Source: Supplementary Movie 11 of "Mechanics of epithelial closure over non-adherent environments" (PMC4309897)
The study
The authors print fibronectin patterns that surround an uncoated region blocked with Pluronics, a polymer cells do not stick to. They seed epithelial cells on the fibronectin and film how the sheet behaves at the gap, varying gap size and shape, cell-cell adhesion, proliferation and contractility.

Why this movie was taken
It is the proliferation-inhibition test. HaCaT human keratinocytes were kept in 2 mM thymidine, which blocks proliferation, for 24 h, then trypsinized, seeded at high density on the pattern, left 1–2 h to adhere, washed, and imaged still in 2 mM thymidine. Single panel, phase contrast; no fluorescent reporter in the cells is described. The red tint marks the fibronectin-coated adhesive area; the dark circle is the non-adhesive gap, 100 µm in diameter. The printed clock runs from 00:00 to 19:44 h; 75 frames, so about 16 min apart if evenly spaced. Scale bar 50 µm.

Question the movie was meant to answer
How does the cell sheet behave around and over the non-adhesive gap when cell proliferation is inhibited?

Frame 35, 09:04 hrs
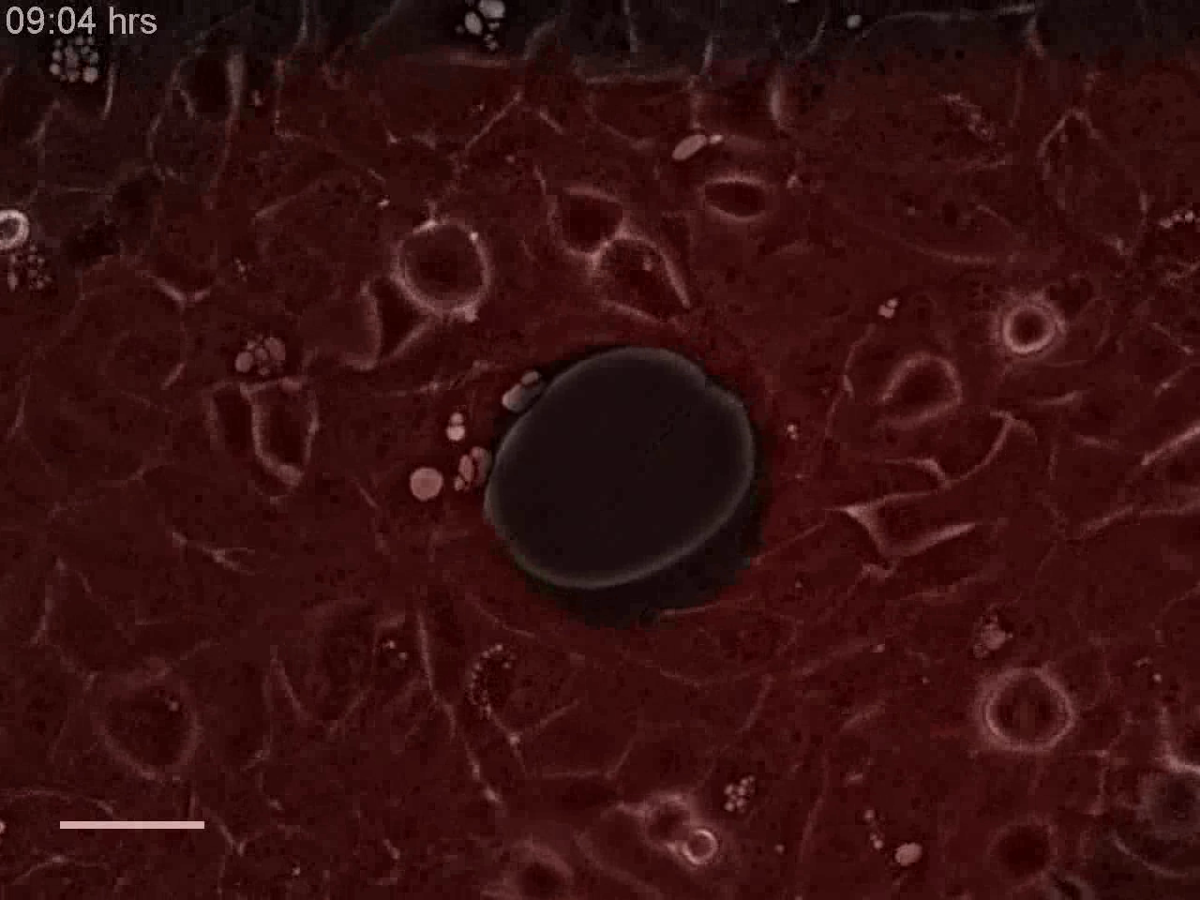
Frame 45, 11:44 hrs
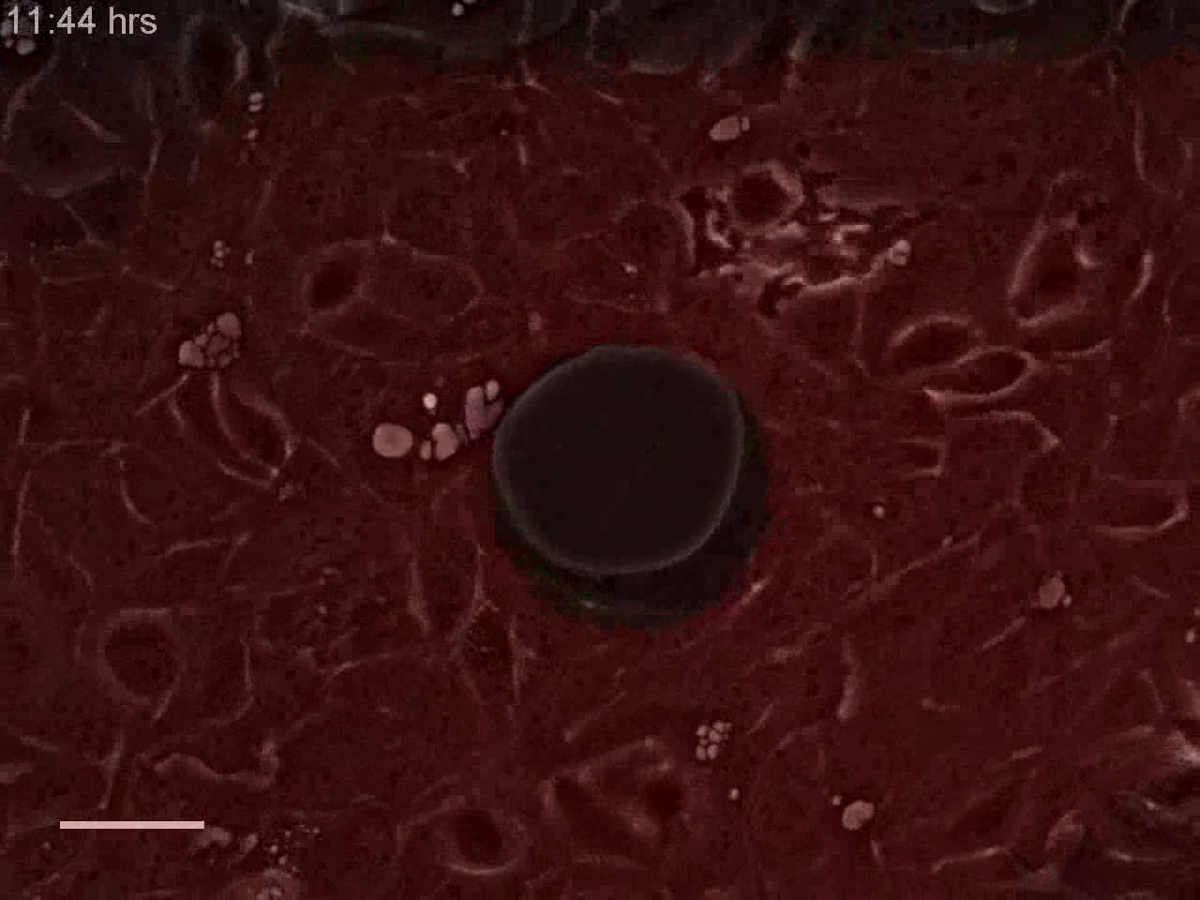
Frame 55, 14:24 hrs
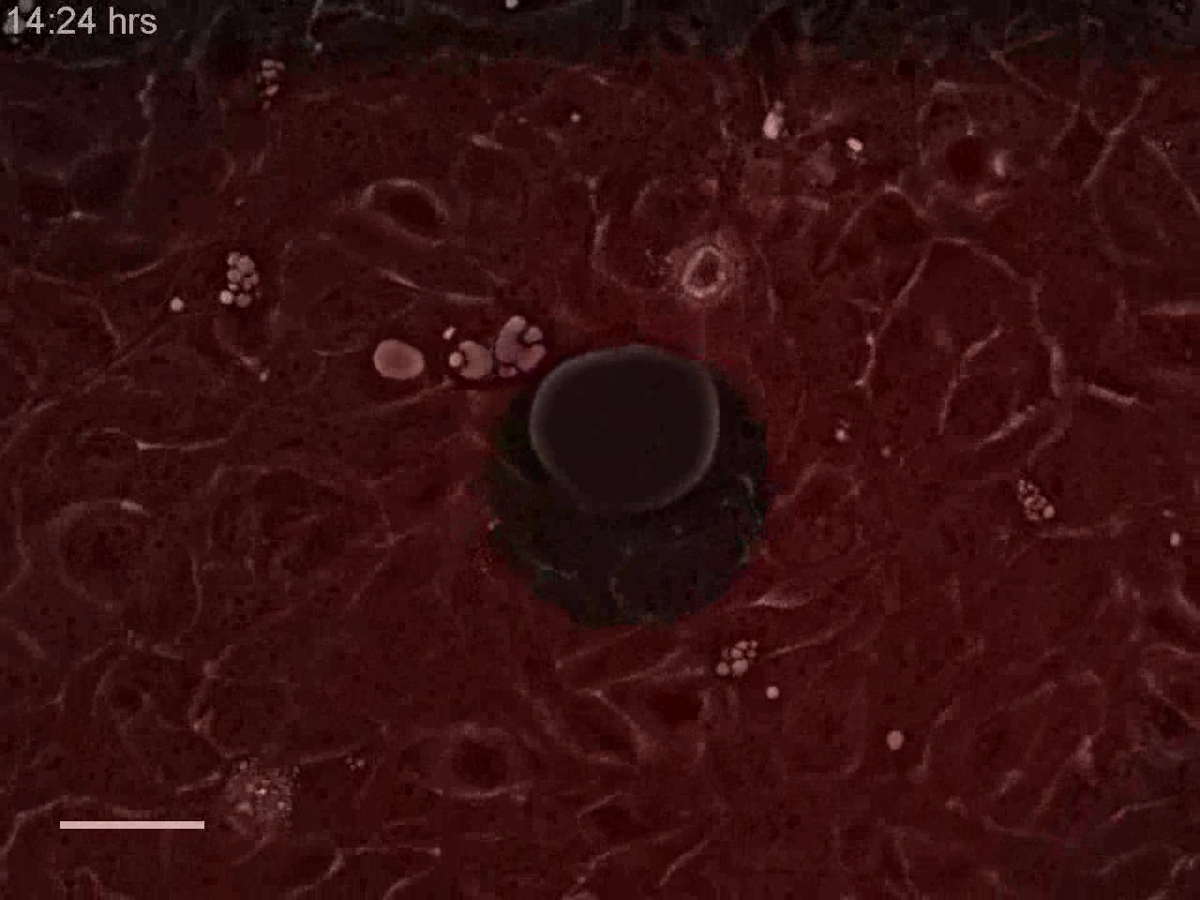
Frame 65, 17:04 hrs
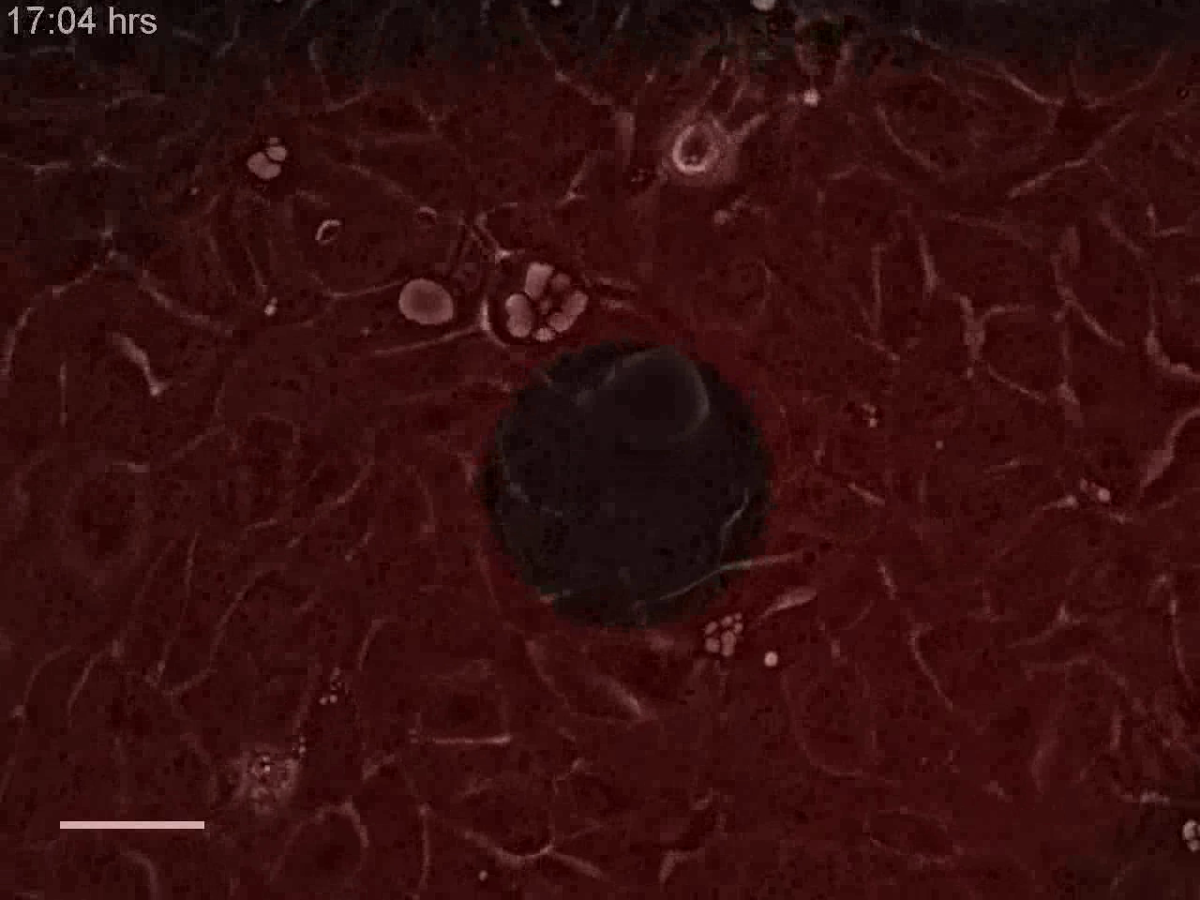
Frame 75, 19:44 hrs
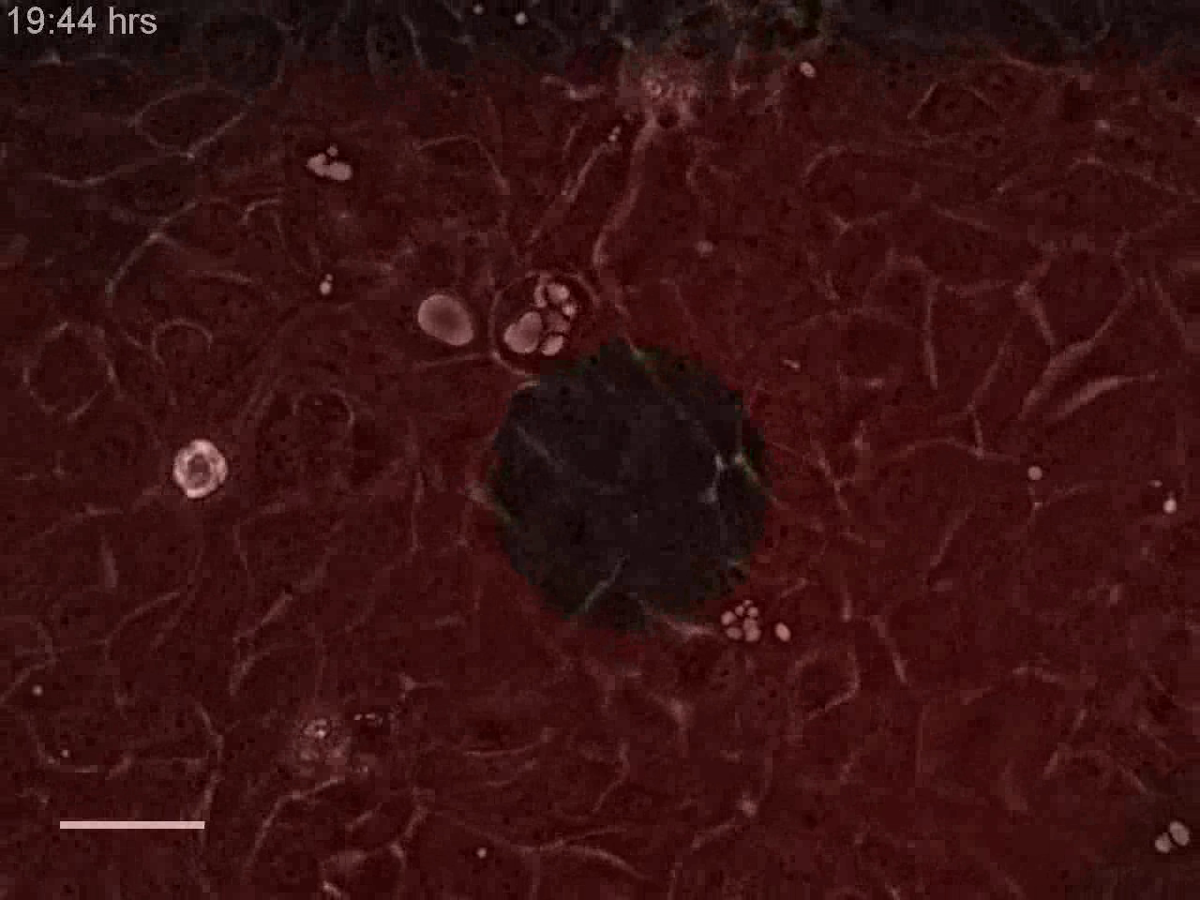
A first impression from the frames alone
The sheet's upward flow may pass through the field as a travelling velocity wave. Seen: bodies at different positions move the same way but not at the same time, while the gap stays fixed. The cluster below the gap moves fastest at about 11:12-12:48 (roughly 30 µm) and then slows. The body right of the gap moves mainly at about 11:44-14:24 and then stops. The large body at the left moves mainly at about 10:40-13:52. The cluster at the far upper left barely moves until about 13:52 and then travels fastest until about 16:48. Inference: motion starts below and reaches the tissue above about 2-3 h later. This looks more like a push or relay from below than a pull that begins above. Known: mechanical velocity waves occur in other spreading epithelial sheets. Here one might deliver cells to the suspended lower margin, which would make closure one-sided. The tracers are few and positions are estimated by eye.

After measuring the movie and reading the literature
Cell-sheet surge crosses field in delayed steps
In one movie, a skin-cell sheet with division blocked surges upward around a hole it cannot grip, block by block, with the top moving about four hours after the fast right side, while the hole closes from below.

What could not be tested comes first: no gap-free square, wider field, traction or perturbation exists for this movie, so cause is open. The episode is one surge at one gap.

What is seen: between about 10 and 17 h the division-blocked HaCaT sheet makes one strong upward excursion past a fixed gap. Debris moves at different times, as the first reader said: half-travel at 12.5 h below the gap, 13.3 h to the left, 15.2 h at the far upper left. The pattern is still, and PIV of the tissue shows the same order, about 0.9 h later per 100 µm upward and 0.4 h per 100 µm leftward.

'Travelling wave' needs trimming. The delay is stepped: the bottom starts first by a frame or two, the right follows within about 30 min and becomes fastest, lower left peaks about an hour later, then the whole top centre and left switch on together at frames 54-56. One site in about 240 peaks between 14 and 15 h, and plane, radial and two-block models fit equally. The right third shows nearly no vertical lag.

The push is half right. Tissue ahead of the first stage is compressed, but when the top moves the tissue behind it is stretched and slower, which suggests a pull from outside the frame or self-propulsion (inference). A large flat cell collapses between frames 43 and 44 and tissue converges on it, but the surge had already begun.

Coherent surges occur in 3 of 3 further HaCaT movies, none described as thymidine-treated and two of them shRNA lines. Their lag does not repeat: along the flow in 1, none in 1, opposite in 1. A slow collective excursion of a sheet confined to a ~800 µm square is therefore the simplest account. The nearest opened papers report velocity waves in division-blocked MDCK strips and sheet-wide HaCaT bursts.

Closure is the more interesting lead, and weak. In the main movie the lower margin rises during stage one while the upper edge stays. The pore lies downstream of accumulated flow clearly in 3 of 4 movies and weakly in the fourth. But in Movie 9 the pore kept rising after the flow reversed, Movie 8 disagrees at 6.6-7.8 h, outlines are imperfect, points are serially correlated, and an earlier failed outline gave the opposite sign for Movie 1. The source paper notes anisotropic closure and shows this gap in Fig. 4e, while its model is radial.

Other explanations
1. Stage drift, focus or timing artefact (<2%): against - pattern fixed, regions move at different times.

2. Dead bodies sliding on cells (<5%): against - surrounding-texture PIV gives the same order. PIV windows include some bodies, so this is not fully independent.

3. A smooth travelling wave from bottom to top (about 20%): for - positive slope, CI excludes zero; the below region is first by one or two frames. Against - block-like peaks, no lag in the right third; plane, radial and two-block models fit peak time equally (R² 0.44, 0.45, 0.44).

4. Two unrelated flows, the second driven from above the frame (about 30%, overlaps the best explanation): for - abrupt joint start of the top, stretch behind it. Against - same direction, in sequence. Needs a wider field; cannot be run here.

5. Collapse of the large flat cell above right of the gap, frames 43-44 (1 event), starts the surge (about 10%) or boosts it locally (about 50%): for - right side peaks at 25-26 µm/h at frames 44-46 while top-mid moves down at 3-7. Against as origin - below moved at frames 39-40, right reached 12-16 µm/h at 41-42.

6. The gap's actin cable drives the flow (about 10%): against - motion is one-directional and reaches the field edges. A gap-free square would be the test; none is available.

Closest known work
Nearest opened: PMC5990758, division-blocked MDCK strips on printed fibronectin, velocity waves without proliferation. Same: waves in a sheet that does not divide. Differs: free front, backward, repeated, about 10 µm/min, no gap.

PMC6131553 (opened): HaCaT sheets without wounds, transient burst of coordinated migration 8-16 h after serum re-stimulation, about 37 µm/h. Same: cell line, transient sheet-wide motion. Differs: serum trigger, no gap, no onset-delay map in the passages read.

Abstract only: PMC4109844 (waves of coordination in migrating monolayers); PMC9371707 (keratinocyte sheet displacement on exit from quiescence); PMC8126771 (asymmetric neuropore closure from geometry).

Memory only, not found by search: Peyret and colleagues 2019, oscillations of confined HaCaT sheets. If right, it would make the surge itself expected.

Left as new: a stepped delay around one non-adhesive gap, and a possible link between flow direction and closing side.

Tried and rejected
General 'relay along the flow' rejected: sign holds in 2 of 4 movies. Smooth front: block and radial models fit equally. Downward-moving late front at the top: about 0.16 h/100 µm, R² 0.29, not convincing. Flat-cell collapse as origin: too late. First control PIV returned nothing, redone.

First pore segmentation visibly failed; it gave median cosines 0.86, -0.84, 0.93 and 0.47, i.e. opposite in Movie 1, but outlined only patches of the pore and is discarded for that reason. The second follows most mid-closure pores, underfills them, and fails on small late ones. Areas from checks are not used; margins in a check are unreliable after about frame 55.

Not run: null distribution for the pore-flow cosine, lag between flow and pore motion, gap-free pattern, wider field.

